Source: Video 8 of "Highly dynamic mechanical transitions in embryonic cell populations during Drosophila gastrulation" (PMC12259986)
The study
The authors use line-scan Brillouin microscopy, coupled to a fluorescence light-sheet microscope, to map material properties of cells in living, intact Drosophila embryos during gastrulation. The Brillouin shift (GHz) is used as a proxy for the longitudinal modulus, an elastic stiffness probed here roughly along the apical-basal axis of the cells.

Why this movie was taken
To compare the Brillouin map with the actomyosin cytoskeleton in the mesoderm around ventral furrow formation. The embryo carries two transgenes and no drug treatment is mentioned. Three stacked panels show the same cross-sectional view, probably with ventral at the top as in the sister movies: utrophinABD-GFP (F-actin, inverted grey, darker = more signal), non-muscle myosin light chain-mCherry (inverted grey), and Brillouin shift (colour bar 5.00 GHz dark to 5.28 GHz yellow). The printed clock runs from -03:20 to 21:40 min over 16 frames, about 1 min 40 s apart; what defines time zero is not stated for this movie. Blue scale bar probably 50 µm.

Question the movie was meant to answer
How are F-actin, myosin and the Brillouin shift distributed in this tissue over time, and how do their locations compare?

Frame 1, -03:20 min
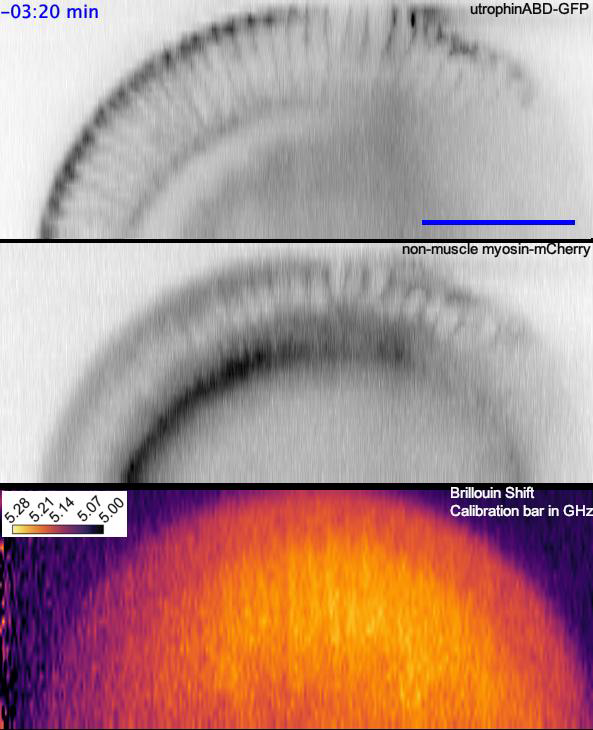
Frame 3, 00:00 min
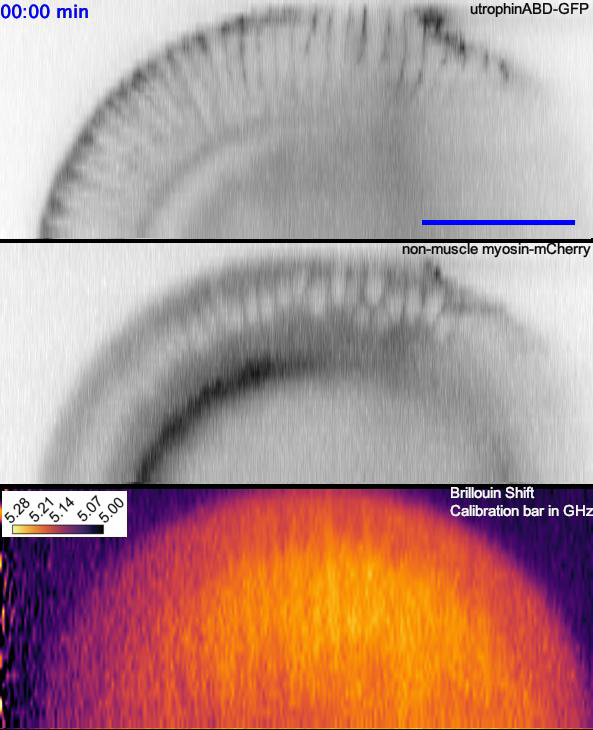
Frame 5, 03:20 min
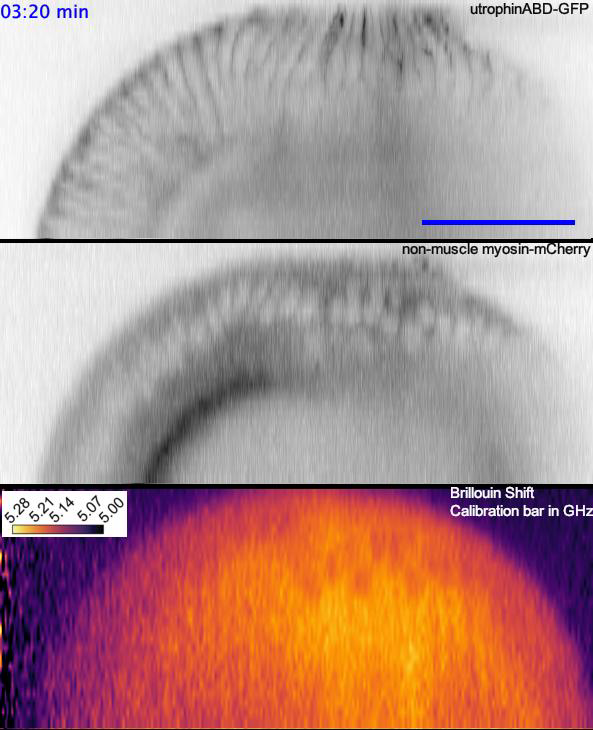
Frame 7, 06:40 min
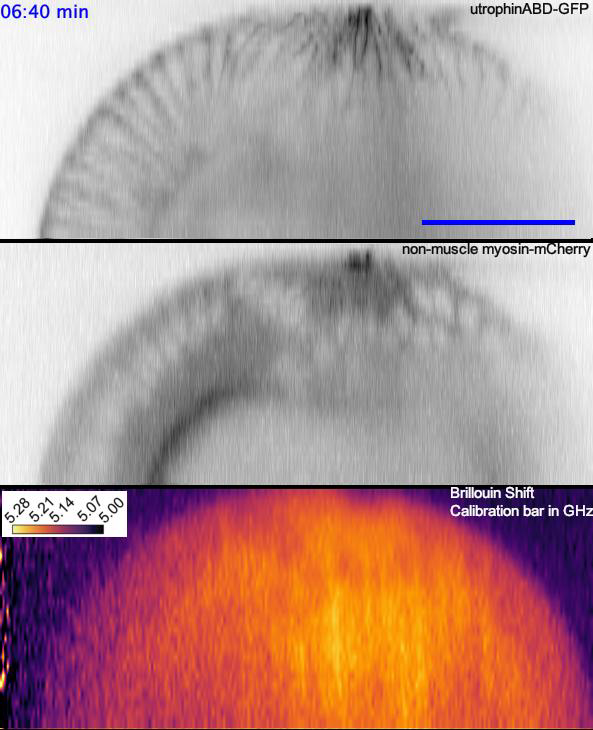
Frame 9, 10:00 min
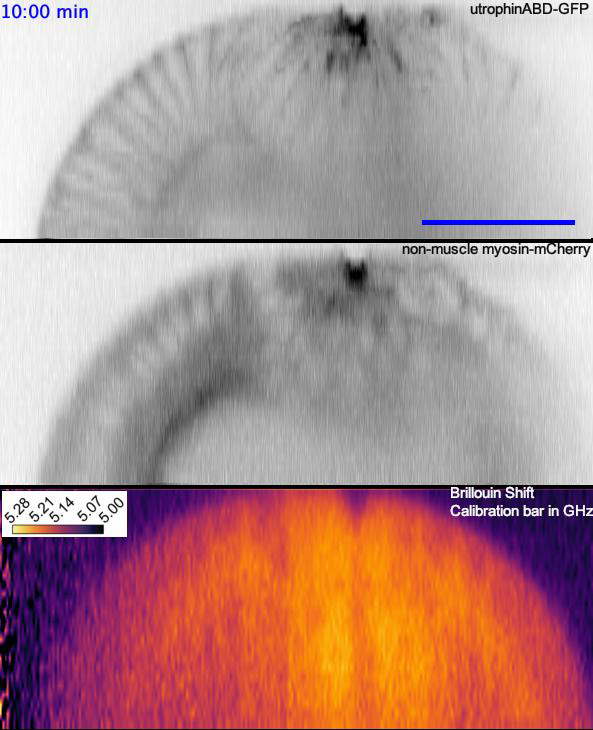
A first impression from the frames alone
Lateral F-actin and the near-surface Brillouin shift rise together before a myosin focus appears. Between 01:40 and 03:20 the ventral cells darken along their F-actin-lined lateral membranes, and the outer central tissue rises by about 10 MHz in Brillouin shift. Apical myosin is only a faint focus at 05:00. The zone just below falls by a similar amount. The earliest mechanical signature therefore matches lateral F-actin and nuclear descent in time and depth better than apical myosin. It could report lateral cortical actin, crowding of narrowing cells, or nuclei trading places with denser cytoplasm. The co-timing is seen; the link is inference.

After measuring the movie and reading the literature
Early Brillouin rise may partly reflect sinking nuclei
In one fly embryo starting to fold its belly inward, the Brillouin signal rose near the surface and fell by the same amount just below, half of it before average actin rose; sinking nuclei fit this best, but a second embryo showed the rise without a clear matching fall, so the cause is untested.

When ventral cells of the fly embryo start to constrict, their nuclei leave the surface and sink. The first reader saw the near-surface Brillouin shift climb at this time with lateral F-actin, before a myosin focus, while the zone below fell.

The limits come first. Cause is untested: no movie here removes lateral F-actin or moves nuclei alone, and refractive index is unmeasured. The depth swap is seen in one of two embryos measured.

The Brillouin part is real in Video 8. The layer 5-15 µm deep rises by 13 MHz between 00:00 and 03:20, against a baseline scatter of at most 1 MHz, while the layer at 20-33 µm falls by 14 MHz. It survives changes of strip width, and yolk stays within about 1 MHz. The outer rise repeats in Video 3 at 11-12 MHz; the fall does not.

The actin part is weaker. Half of the step is in place at 01:40, when mean F-actin in the layer has not risen, and after 03:20 the Brillouin value is flat while F-actin and diffuse myosin climb by about 43%. Yet lateral F-actin contrast jumps by 03:20, and over frames 1-6 F-actin correlates with Brillouin shift at 0.85. Sampling at 100 s cannot order them. Apical F-actin and myosin leave baseline together and the panel clips the surface, so 'before a myosin focus' says little.

Sinking nuclei fit Video 8 somewhat better. Pale shadows in the myosin channel, which I infer are nuclei, deepen with a dip in the Brillouin profile; Brillouin shift follows that pattern locally, with no residual link to F-actin. The 5-33 µm column moves less than 2 MHz until 06:40, and a net rise of 10 MHz appears only at 11:40. In Video 3, which has a nuclear marker, high H2Av goes with low Brillouin shift (about -0.3, but only -0.08 at 2.12 min), and local changes oppose each other.

Video 3 also speaks against a pure swap. Its deep layer falls by only 1 MHz, its column gains about 7 MHz by 4 min, and lateral ectoderm is steady, so this is not drift. Something is added there; microtubule alignment is one candidate.

The paper already places high-shift pixels in the space that grows as nuclei descend (Fig. 2b, Video 7), says actomyosin does not match, and credits microtubules. Fig. 3a skips 01:40-05:00. What is left as new is narrow: a one-embryo depth swap, and the possibility, not found in the sections I read, that departing low-shift nuclei contribute. Depth profiles over all nuclear-marker embryos, with refractive index, would test it.

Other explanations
- Sub-apical microtubule alignment, the paper's model (about 20%). For: EB1 alignment changes most between 0 and 6 min; Colcemid lowers the maximum. It could supply Video 3's net gain. Against: does not predict the deep fall in Video 8; the paper reports a similar initial rise in Colcemid (6-cell mean, so the outer band is not isolated). Microtubules not imaged here.
- Crowding of narrowing, lengthening cells (about 8%). For: net rise in Video 3. Against: flat column in Video 8.
- Lateral cortical F-actin (about 7%). For: r 0.85 over frames 1-6, raw spatial r 0.28 at 03:20 (null SD 0.06), lateral contrast up by 03:20; in Video 3 BS-membrane r reaches 0.33 at 6.35 min. Against: half the step precedes a mean F-actin rise, BS plateaus while F-actin climbs 43%, partial correlation near zero; the paper says its roughly 3 µm axial point spread cannot resolve membrane-associated actin.
- Imaging artefact (about 5%): drift, focus, light path, display. Against: yolk, flank and lateral ectoderm stable in the window, change is depth-specific.

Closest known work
- Nearest: PMC12259986 (source, opened). Same: sub-apical BS rise while nuclei move basally, judged not to match actomyosin. Differs: credits microtubules. Left as new: in one embryo, the early outer rise is matched by a fall below with a flat column, and half of it precedes a mean F-actin rise.
- PMC10172129 (opened, passages): line-scan method paper; mesoderm-average BS rises 10-20 MHz from apical constriction. No depth profile or actin marker in the passages read.
- PMC8816383 (opened, passages): in HeLa cells nucleoplasm has lower refractive index and density than cytoplasm but higher longitudinal modulus, a caution against reading compartment BS as stiffness. Different cells, no morphogenesis.
- PMC11586522, PMC8896829, PMC9081377, PMC6276876: search abstracts only, not opened.

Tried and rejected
- Lateral F-actin as local correlate of BS: raw r 0.13-0.28 in frames 3-7, but -0.16 to 0.09 with the myosin-channel pattern held constant.
- Global drift: yolk, flank and lateral ectoderm stable in the window. Yolk in Video 8 falls 10-12 MHz after 16 min, so late absolute values are unsafe.
- The region below the mesoderm in Video 3 was rejected as a drift control: it rose up to 53 MHz as mesoderm thickened into it.
- A paired deep fall and flat column as a general rule: not supported by Video 3.
- Nuclear-shadow depths are approximate: several minima per frame from 03:20.
- Automatic midline detection failed in some frames; the ROI uses the agreeing frames, with wider ROIs as a check.

